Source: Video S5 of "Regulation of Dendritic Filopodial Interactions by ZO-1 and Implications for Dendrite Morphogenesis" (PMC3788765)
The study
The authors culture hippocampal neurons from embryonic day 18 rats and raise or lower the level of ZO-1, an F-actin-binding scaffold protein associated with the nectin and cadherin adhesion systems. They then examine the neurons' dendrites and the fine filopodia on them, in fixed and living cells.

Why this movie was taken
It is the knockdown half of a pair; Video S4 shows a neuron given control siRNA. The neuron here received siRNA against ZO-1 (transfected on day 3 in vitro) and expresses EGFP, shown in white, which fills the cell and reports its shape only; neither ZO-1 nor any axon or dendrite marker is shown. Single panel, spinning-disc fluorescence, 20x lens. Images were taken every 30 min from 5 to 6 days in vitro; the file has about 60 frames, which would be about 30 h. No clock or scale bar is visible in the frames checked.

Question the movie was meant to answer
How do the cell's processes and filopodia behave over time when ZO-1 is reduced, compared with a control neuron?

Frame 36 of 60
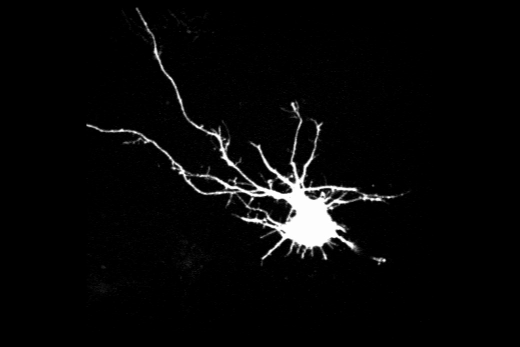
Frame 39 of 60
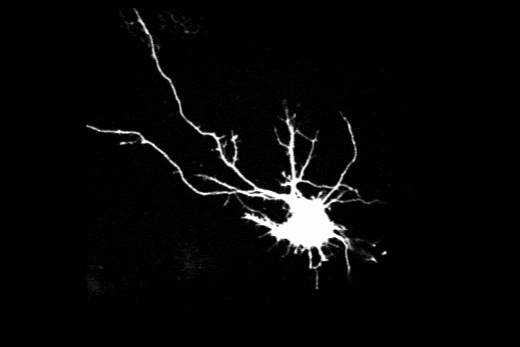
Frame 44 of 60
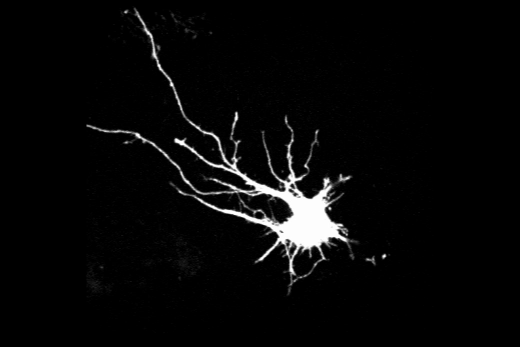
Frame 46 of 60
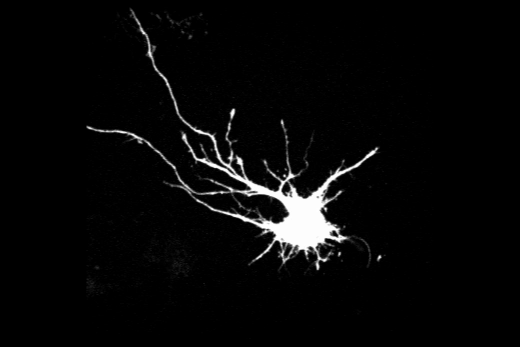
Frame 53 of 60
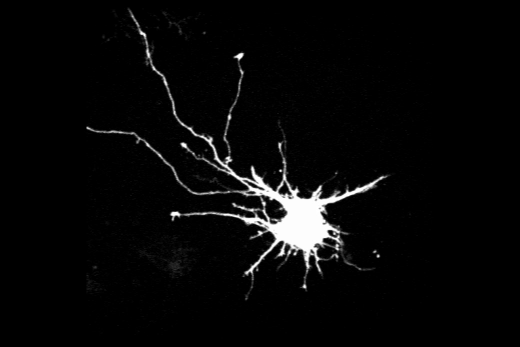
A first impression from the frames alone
A fixed EGFP-bright deposit that the cell's processes repeatedly reach and leave. Seen: a compact bright spot lies away from the cell in frames 33-34. A process with a bright tip lies at about the same place in frames 36-44. After that process is no longer visible, one or more spots stay there to frame 60. Other far-side processes point to or approach the site again around frames 51-53. A faint tip also seems to lie near it in frame 30, before the spot is clear. The spots shift only with the slow drift of the whole field. The notes do not mention them. Inference: a growth-cone tip may adhere so firmly that it stays behind when its shaft retracts, and the deposit may then guide or hold later processes. Against a simple loss of all adhesion under ZO-1 knockdown, this would put the weak point in the shaft or its link to the tip. Fluorescent debris that processes meet by chance is the main alternative.

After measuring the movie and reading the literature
A neuron's retracting process leaves a bright remnant
After one thin process of a cultured neuron pulled back, a bright speck stayed where its tip had been for about 14 hours; later processes touched it no more often than chance would explain, and one control neuron left a similar speck.

Neurons in culture constantly push out and withdraw thin processes. In this ZO-1 knockdown movie one withdrawal appears to leave something behind. What cannot be tested here comes first: there is no membrane marker, no z-stack, and 30 min between images, so breakage, vesicle nature and adhesion are inferred.

The site, on the far lower side of the soma, is dark for the 15 frames before a faint process reaches it in frame 32. In frame 33 the process is short again and a compact bright spot sits there. It stays to the last frame, about 13.5 hours. In 4 of 10 tested frames (33, 34, 47, 55) nothing above background surrounds it, while all 6 frames with a touching process give a strong signal; the other 6 are marginal or show weak signal, probably its own satellites. It is not rigidly fixed: it drifts with the field but also wanders, and becomes one to four round particles that rearrange. I read it as a process tip that stayed on the dish and rounded up, at about 70%.

Two further events support this: a smaller spot on the same cell after another withdrawal, and one in the control-siRNA neuron, where a tip ball is separate by frame 2 and alone by frame 5. None was clear in the other three movies. The control case counts against any link to ZO-1; with one cell per condition no rates can be compared. Against the reading, only 1 of about 5 visits to the site was followed by a deposit, and the spot is brighter than the faint tip of frame 32. Settled debris remains possible.

The more interesting claim, that the deposit guides or holds later processes, is not supported. There are two contact episodes, frames 36-46 and 51-52. Over frames 33-60 the site is touched 46% of the time, but 3 of 22 comparison positions equal or exceed that, and 2 arrivals is ordinary (mean 1.73). In frames 45-60 it is at the average (25% against 24%). Only frames 33-44 stand out, through a single long contact. Processes also reached this place at frames 7, 11 and 15-16, before the deposit existed.

I found no mention in the source passages read, and Fig. 4B enlarges another side of the cell. The nearest opened paper, PMC2724735, shows membrane shedding by growing fly nerve terminals; PMC11257967 reviews scission of protrusions pulled against a substrate. What is new is only this instance. Low interest.

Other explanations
1. Floating EGFP-positive debris that settled at the site at frame 33. For: several round particles near the soma in frames 40-54; 30-min gaps; spot brighter than the frame-32 tip. Against: arrival within one frame of a process at that place, and one further example each in S5 and S4. About 18%. Not excludable without a spectral or membrane test.
2. Still attached by an out-of-focus or sub-threshold shaft. For: faint or invisible shafts elsewhere, black-clipped display, weak ring signal in some frames. Against: no ring signal in frames 33, 34, 47, 55 and round particles rearranging for hours. About 10% for the whole period; more plausible in frames 33-44 only.
3. Camera or compression artefact. Against: it moves with field drift, changes shape and merges with processes. Under 2%.

Added claims, separate from the origin of the spot:
4. The deposit attracts or holds later processes. For: the frame 36-46 contact is long, and occupancy in 33-44 exceeds all 22 comparison positions. Against: 1 episode, chance level in frames 45-60, ordinary number of arrivals, and pre-deposit visits in the same direction. About 5%.
5. A ZO-1-specific weak point between shaft and tip. Against: a similar event in the control-siRNA neuron; one cell per condition; ZO-1 not imaged. About 4%.

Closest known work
Nearest opened: PMC2724735 (passages). Growing Drosophila neuromuscular terminals shed membrane debris and detached boutons; it also summarises axosome shedding at mammalian neuromuscular synapses (Bishop et al. 2004, not opened). Same: neurons shed membrane during normal remodelling. Differs: presynaptic, in vivo, cleared by glia and muscle; its authors had not directly seen debris form after synaptopod expansion or retraction.
PMC11257967 (opened at passages): review of filopodia-derived vesicles, migrasomes and protrusion scission, including pulling against the substratum as a force for tip scission. Same: proposed mechanism. Differs: not this preparation.
PMC11473597 and PMC11081009 (abstracts only): migrasomes on retraction fibres, including those left by retracted lamellipodia or filopodia. Differs: defined by markers not imaged here.
PMC3788765 (source; passages opened): no mention found.
Left as new: only the instance, a few left-behind tips in cultured hippocampal neurons (S5: 1 clear, 1 weaker; S4: 1 clear) with about 13.5 h persistence for one of them.

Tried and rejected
- Rigid fixation: rejected; the drift-corrected position wanders and the cluster rearranges.
- Enrichment of visits: first versions used a fixed ring, gave higher site values (0.48-0.52) and could count the spot or overlapping neighbouring positions; the spot-masked, non-overlapping version is relied on.
- A faint speck near (388,192) as another shed tip: rejected, since a dim spot may already be there in frame 22 before the process arrives.
- Automatic spot linking across movies: many S4 tracks are beads on attached processes, so no rates were taken from it. S1-S3 differ in gain, so the lack of clear cases there is weak.
- Smudge-based drift in the lower left was unreliable before frame 45; neurite registration used instead.
- In my first draft frame 48 was listed as having no link; its ring value is marginally above background (2.1 against 2.0), so it was removed.

